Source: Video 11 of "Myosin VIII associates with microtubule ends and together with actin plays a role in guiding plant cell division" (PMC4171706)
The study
The authors use genetics and live imaging in the moss Physcomitrella patens, and in tobacco BY-2 cells, to ask what actin and the class VIII myosins do in the phragmoplast, the microtubule-based structure that directs vesicles to the new cell plate when plant cells divide.

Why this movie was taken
It is the drug-treated member of a set of three, the others being an untreated wild-type cell and a cell lacking all five myosin VIII genes. A wild-type moss cell was kept in 25 µM latrunculin B, which depolymerizes actin, for 2 h, then stained and imaged still in the drug. Left panel: GFP-tubulin (microtubules). Middle: FM4-64, a membrane dye that labels membrane added to the cell plate. Right: merge, GFP-tubulin green and FM4-64 red. Single focal plane, scanning confocal. The clock runs from 0 to 600 s over 301 frames, so about 2 s apart. Scale bar 5 µm. The labels do not name the treatment; it comes from the caption.

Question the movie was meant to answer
In a cell treated with latrunculin B, how are the phragmoplast microtubules and the FM4-64-stained membrane arranged, and how do they change over time?

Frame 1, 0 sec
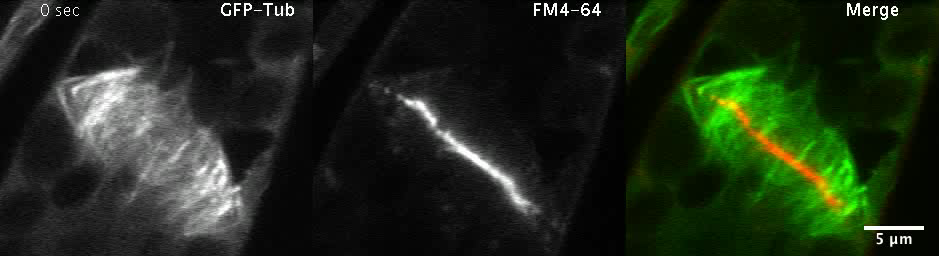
This moss cell is in cytokinesis, building a new wall with its phragmoplast. Two opposed sets of microtubules, with plus ends toward the midplane, normally carry Golgi-derived vesicles inward, where they fuse into the cell plate. The phragmoplast grows outward by adding microtubules at its rim while older central ones disassemble, until the plate meets the parental wall. Actin and myosin VIII are thought to help guide that rim to the cortical division site. Latrunculin B tests what microtubules and membrane can do without actin, although actin is unlabelled here, so its loss rests on the treatment.

The cell is already well into plate assembly: FM4-64 marks a nearly continuous oblique plate about 15 µm long, so vesicle delivery and fusion have proceeded despite the drug. Microtubules flank it on both sides and are brightest at the two ends, with a fainter middle, as expected of an expanding phragmoplast. Their order looks imperfect: bundles at the ends run at differing angles, and one end tapers to a point toward the cortex. The plate is kinked near that end, with separate FM4-64 spots beyond it, probably membrane not yet joined to the plate. Whether these irregularities come from actin loss needs the untreated cell for comparison.

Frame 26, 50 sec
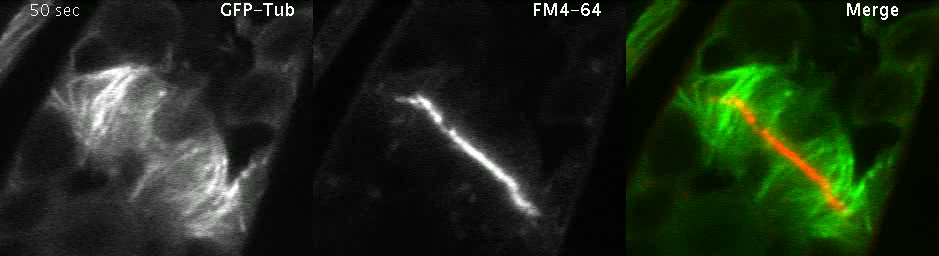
The phragmoplast is emptying its centre and concentrating microtubules at its two ends, so its normal switch from a solid array to a ring, seen here in section, proceeds in the presence of latrunculin B. Mid-plate microtubules thin progressively, and by about 34 to 50 s a rounded tubulin-poor gap opens on one side of the plate, with a smaller notch opposite. Probably older microtubules depolymerize where the membrane has consolidated, although the gap's smooth outline suggests an organelle may also be moving into the space.

The remaining microtubules gather into thicker, brighter bundles at the kinked end. There, the pointed array has opened into several strands fanning toward the cortex at different angles, so this edge is reorganizing without becoming evenly aligned. The plate stays continuous and gains little length. At the kinked end the detached FM4-64 spots fade as the tip thickens and turns sideways, which could reflect their fusion or drift out of focus.

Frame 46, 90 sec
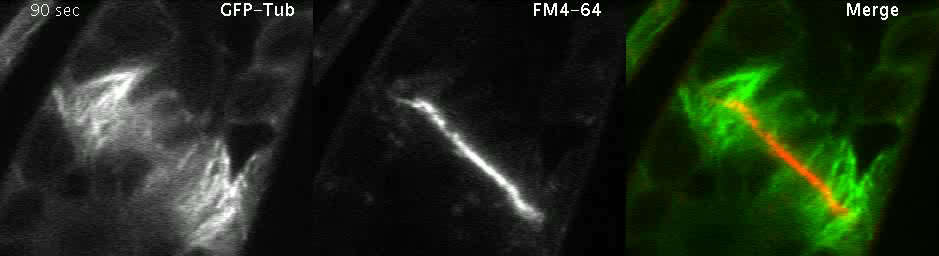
The phragmoplast is now resolving into two separate clusters of microtubules, the two sides of the ring in section, so clearing of its centre continues in latrunculin B. Near mid-plate, the remaining bundles shorten and fade: the long strand beside the notch is largely gone by 90 s, leaving diffuse tubulin signal. The rounded gap loses its sharp border as the faint curved microtubules around it break up. This fits net depolymerization, though an organelle in the gap remains possible.

The ends keep their polymer but reorganize. At the kinked end, the outer strands narrow into a compact wedge, and the cortical fan gives way to a straight bundle lying along the cell's edge. At the opposite end, bundles separate into distinct, unevenly angled strands. The plate stays continuous and hardly lengthens, its kinked tip still turned sideways, but its whole FM4-64 bead pattern shifts about 0.4 µm toward the opposite cortex while the cell outline stays still. The plate is therefore starting to slide within the cell, probably because its edges are not yet firmly anchored. Whether actin loss loosens that anchorage cannot be judged from this cell alone.

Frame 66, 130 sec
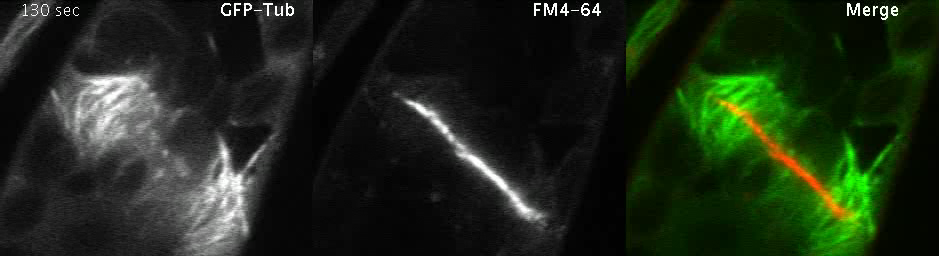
The phragmoplast has lost most of its long central bundles, leaving a cluster around each plate edge. The last clear mid-plate strands shorten and fade by about 110 s, and tubulin signal flanking mid-plate is now down by about a third from the start. Diffuse signal and short tubulin-bright fragments persist beside the plate and along the inner border of the kinked-end cluster, so clearing is unfinished. The fragments are probably remnants of depolymerizing bundles, though some could be filaments crossing the focal plane. FM4-64 remains continuous where bundles have gone, so the plate there no longer depends on a dense array to hold together.

At the kinked end, the compact wedge loosens into a broad tuft of splayed bundles that still envelops the plate tip. At the opposite end, the bundles draw into tighter strands converging near the cortex. The sideways tip fades and the plate straightens by about 116 s without clear lengthening, either because flexible edge membrane was pulled into line or because the bent part left the focal plane. The plate's bead pattern moves another 0.3 µm or so toward the opposite cortex. A plate pulled along its own length could also straighten, so sliding and straightening may be linked.

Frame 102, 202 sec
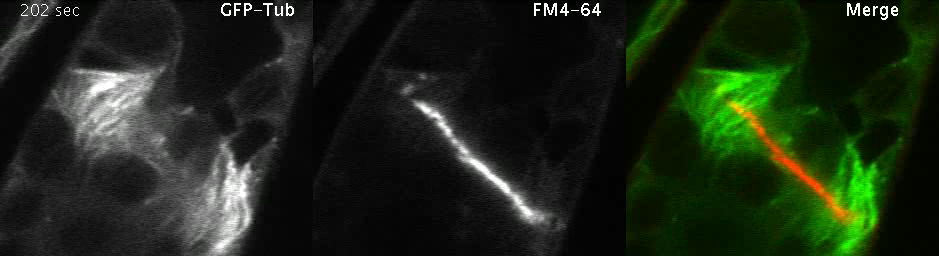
The plate is sliding as a unit toward the opposite cortex rather than growing at both edges. Beads along its whole length shift together by about 0.4 µm over this interval, while the cell outline stays put. The opposite tip nears its cortex, and the kinked tip backs away from its own, by somewhat more than the slide itself, to roughly 4.5 µm short. A poorly anchored plate, pulled harder on one side or carried by the cytoplasm, could behave this way; which applies is not shown.

At the opposite end, the strands that had converged near the cortex gather into thicker, more parallel bundles curving along the cell edge and past the plate tip. At the kinked end, the tuft passes through a tangled, poorly aligned mesh near 160 s, then compacts by 202 s into a wedge with a dense outer band and better-aligned bundles. FM4-64 spots appear beyond the kinked tip from about 154 to 166 s and stay nearly in place as the plate edge moves away, so they may be membrane left behind as well as newly delivered vesicles. An edge tilted out of plane could look similar.

Near mid-plate, tubulin fragments keep dwindling around a rounded void whose border sharpens again, favouring an organelle there, perhaps a chloroplast or vacuole.

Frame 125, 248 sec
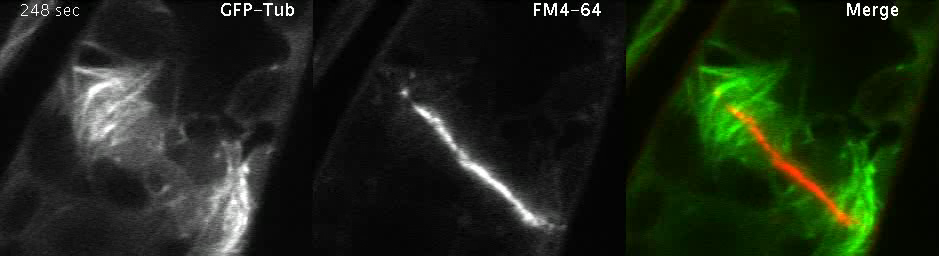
The opposite plate edge closes on the parental wall while the kinked edge stays short of it. The plate slides about a further 0.3 µm, and from about 230 s patchy FM4-64 signal spans most of the last gap between the opposite tip and the cortex. This contact looks uneven, so membrane there is probably not yet one smooth sheet. The kinked tip makes no advance.

Microtubules keep turning over at both edges. At the opposite end, the innermost strands, which arched back from the plate, shorten and break up between about 224 and 248 s, leaving the remaining bundles pressed along the cell edge around the plate tip. Net loss on the inner side with polymer kept outside fits the usual clearing behind an expanding rim. At the kinked end, the dense outer band loosens and bundles again cross at mixed angles.

FM4-64 spots still sit just beyond the kinked tip, with one close to it at 248 s but not clearly joined. Membrane at this edge thus remains patchy, which is consistent with poor guidance without actin but does not prove it.

Near mid-plate, a tubulin-lined strand reaches out by about 218 to 224 s, then shrinks to curved fragments as the dark voids change shape and position. These outlines probably include thin cytoplasm between shifting vacuoles or other organelles, not only microtubules.

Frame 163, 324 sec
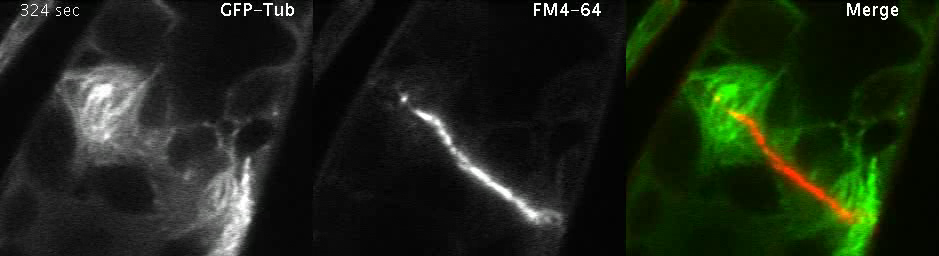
The phragmoplast still cycles its kinked-end microtubules through temporary arrangements without advancing that plate edge. From about 260 to 298 s the crossed bundles line up side by side, running steeply across the plate as in an ordered phragmoplast. By 312 to 324 s they curve and splay again into a rounded, swirled mass. Microtubules can therefore align under latrunculin B, but here the order does not last; lost actin-based guidance is one possible reason.

At the opposite end, inner strands extend away from the plate until about 286 s, then shorten and thin, leaving a dense bundle along the cell edge with short strands fanning inward. The bright plate edge gains about 0.6 µm here and nearly meets the cortex, although the plate as a whole now slides by only about 0.1 µm. Membrane is therefore probably filling in locally, ending in a forked or looped patch not yet consolidated.

As sliding slows, the plate bends again near the kinked end from about 274 s and bows along its length, to about 1.5 µm off a straight line between its ends. It remains flexible, and compression against the cortex is one possible cause. The FM4-64 spot ahead of the kinked tip stays distinct.

Near mid-plate, thin tubulin-containing strands now meet between rounded voids, supporting cytoplasm squeezed between vacuoles or other organelles.

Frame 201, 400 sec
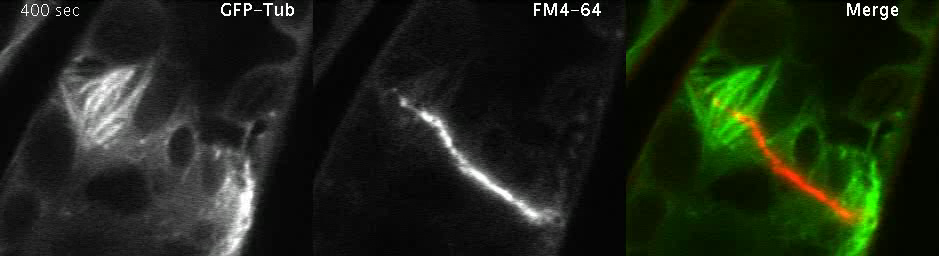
The kinked-end phragmoplast regains order in latrunculin B. From about 350 s its swirled mass resolves into thick, separate bundles crossing the plate steeply, and by 362 to 400 s they form a fan with clear gaps between them. The loss of alignment seen at 324 s was therefore reversible, so microtubules can organize without intact actin, probably through turnover and crosslinking, though they still splay.

Membrane here also becomes more continuous: the FM4-64 spot that lay ahead of the plate is joined to it by a beaded line by about 388 to 400 s, recovering about 1 µm of plate at this edge. This could be local vesicle fusion or the tip tilting into focus; the plate itself barely slides now, so sliding does not explain it. Faint FM4-64 streaks follow the microtubule bundles closely, so GFP bleed-through is likely, though membrane on microtubules remains possible.

At the opposite end, bundles stay pressed along the cell edge. The forked membrane patch persists and rounds into a small ring beside the cortex, so this edge has almost arrived but its membrane is still not a flat sheet.

Near mid-plate, the rounded void becomes two, separated by tubulin-containing cytoplasm, as expected of vacuoles or other organelles shifting or changing shape.

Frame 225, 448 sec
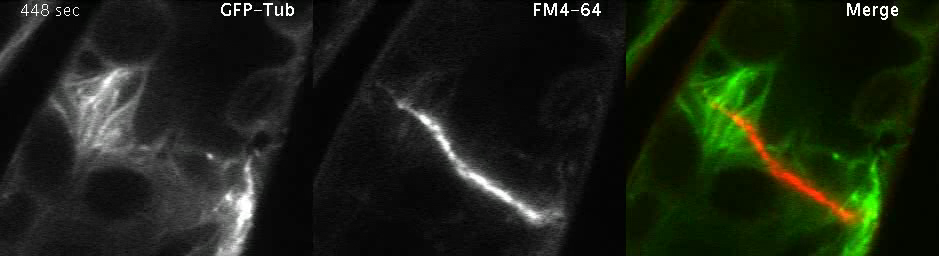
The plate edge at the kinked end is consolidating while its microtubules lose some of the order they had regained. The beaded FM4-64 line joined to the plate at 400 s becomes a smoother, tapered tip by about 432 to 448 s, and the bend behind it softens. Its persistence favours local membrane fusion over a brief focus shift, though the tip gains little further length. Around it, the clearly separated bundles cross and merge again from about 416 s, and the innermost bundle thins, so alignment under latrunculin B is again short-lived.

At the opposite end, the short strands fanning inward largely disappear, leaving polymer in a compact band along the cell edge with no clear plate advance.

Near mid-plate, the smaller rounded void narrows and is gone from this plane by about 440 s, probably because a vacuole or other organelle moved or changed shape. A tubulin-bright spot persists on the cytoplasmic strand left there, possibly a short microtubule remnant or a bundle seen end-on.

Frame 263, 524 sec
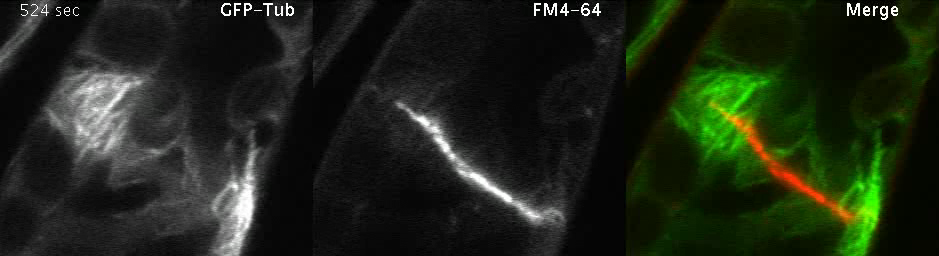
The kinked-end phragmoplast prunes its innermost microtubules and packs the rest into a denser, shorter array, still without advancing the plate. The inner bundle arching around a tubulin-poor gap thins by about 486 s, shortens to a spike on the plate by 498 to 512 s, and is gone from this plane by 524 s. This fits depolymerization on the inner side, as in normal clearing. The remaining bundles stay oblique to the plate and cross more by 524 s, so dense packing here does not mean better alignment.

FM4-64 stays continuous, and the tapered tip holds its position while its signal strengthens back toward the plate. The membrane joined earlier is therefore probably thickening by further fusion, although better focus could contribute. At the opposite end, the cortical band remains and a tubulin loop stands out around the plate tip from about 512 s, beside a small ring-like FM4-64 patch, possibly membrane folded or unfused there.

Near mid-plate, the bright tubulin spot disappears and the large void flattens as cytoplasmic strands shift, probably reflecting a deformable vacuole.

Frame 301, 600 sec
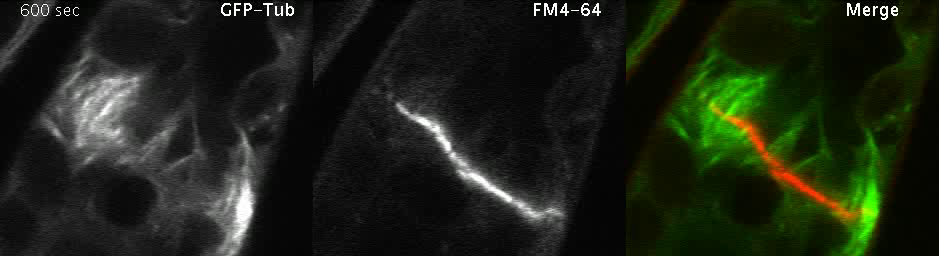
The phragmoplast ends the movie still turning over its microtubules around a continuous plate that gains little in this interval. At the kinked end, a straight inner bundle stays anchored at the plate until about 588 s, then dims as nearby strands curl by 600 s. Overall alignment there changes little, so this is a local rearrangement. The plate stays bowed, and its FM4-64 tip still stops about 3 µm short of the cortex, with only faint spots beyond.

At the opposite end, the tubulin loop is gone by about 550 s, and the cortical band later frays into strands while keeping its direction. The small FM4-64 ring becomes a simpler tip by 600 s, within about 0.5 µm of the cortex, through membrane consolidation or a focus change.

Near mid-plate, short tubulin strands reach from the plate from about 550 s and lengthen by 600 s, so clearing there may be incomplete, although some may be cytoplasm between vacuoles.

Overall, under latrunculin B, central clearing, membrane fusion and microtubule turnover all proceed. The plate gains only about 1.6 µm in length, slides nearly 2 µm toward one cortex and bows, leaving its other edge unfinished. Stable alignment develops only at the edge that meets the cortex. Attributing the uneven arrival to actin loss needs more cells.

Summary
In cytokinesis, phragmoplast microtubules guide vesicles that fuse into the cell plate, then clear from the centre and persist at the growing rim. This latrunculin B-treated cell begins with a nearly continuous plate about 15 µm long inside a broad phragmoplast. Tubulin flanking mid-plate falls by about a third by 130 s and levels off near 250 s, leaving a cluster at each edge. At the opposite end, microtubules become and stay aligned along the cortex from about 200 s. At the kinked end their alignment fluctuates without lasting gain.

FM4-64 stays continuous, but the plate moves. From about 50 to 250 s it slides roughly 1.3 µm toward the opposite cortex, and nearly 2 µm by the end, while the cell outline stays still. The opposite tip closes a gap of about 2 µm and nearly reaches the cortex by 300 s, mostly by this sliding. The kinked tip first backs away to about 4.5 µm from its cortex, then regains about 1.5 µm, mainly as a separate membrane spot joins it near 390–410 s, and ends about 3 µm short. The plate straightens by about 116 s, then bows from about 250 s and stays bowed.

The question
Microtubules flank the plate on both sides, first along its whole length and later mainly as two edge clusters. One cluster lies steadily along the cortex; the other crosses, splays and partly realigns. FM4-64 marks one continuous plate that lengthens only about 1.6 µm in 600 s, with spots beyond the kinked tip until they partly join it. In the untreated cell of the same set, both edges reach the wall, the plate slides no more than about 0.3 µm, and it bows by about 0.4 µm or less, against 1.3–1.6 µm here after 300 s. Its central microtubules also clear, so clearing does not need the drug to explain it. The movie answers the descriptive question clearly within this focal plane. On actin's role it is suggestive only: the defects fit lost anchoring or guidance to the cortical division site, where myosin VIII and actin are reported to link phragmoplast microtubules (PMC4410512). In tobacco BY-2 cells, disrupting actin slows plate expansion by about 10% early and 25% late without stopping it (PMC2490694). One cell per condition and unlabelled actin cannot establish cause.

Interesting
1. The plate slides as a unit toward one cortex. Without actin links on both sides, pull from one edge or cytoplasmic movement may go unopposed. Sure of the sliding in this plane, since all parts of the plate shift together while the cell edge does not; the cause is a guess. Test by tracking plates in several cells with and without drug, in z-stacks, and by cutting microtubules at one edge with a laser.

2. The two edges differ in microtubule order. Alignment rises and holds at the edge that meets the cortex, while the other edge fluctuates. Cortical contact may stabilize microtubules. Fairly sure of the difference; the smaller kinked-end swings are less certain. Test by imaging the plus-end marker EB1 and a division-site marker at both edges.

3. The plate bows as it stops sliding, and tubulin strands reach from near mid-plate from about 550 s. The membrane may still be soft and compressed between its edges, and unfinished regions may recruit microtubules. Sure of the bowing, unsure whether the strands are microtubules or cytoplasm between vacuoles. Test with callose staining, a vacuole marker and EB1 imaging.

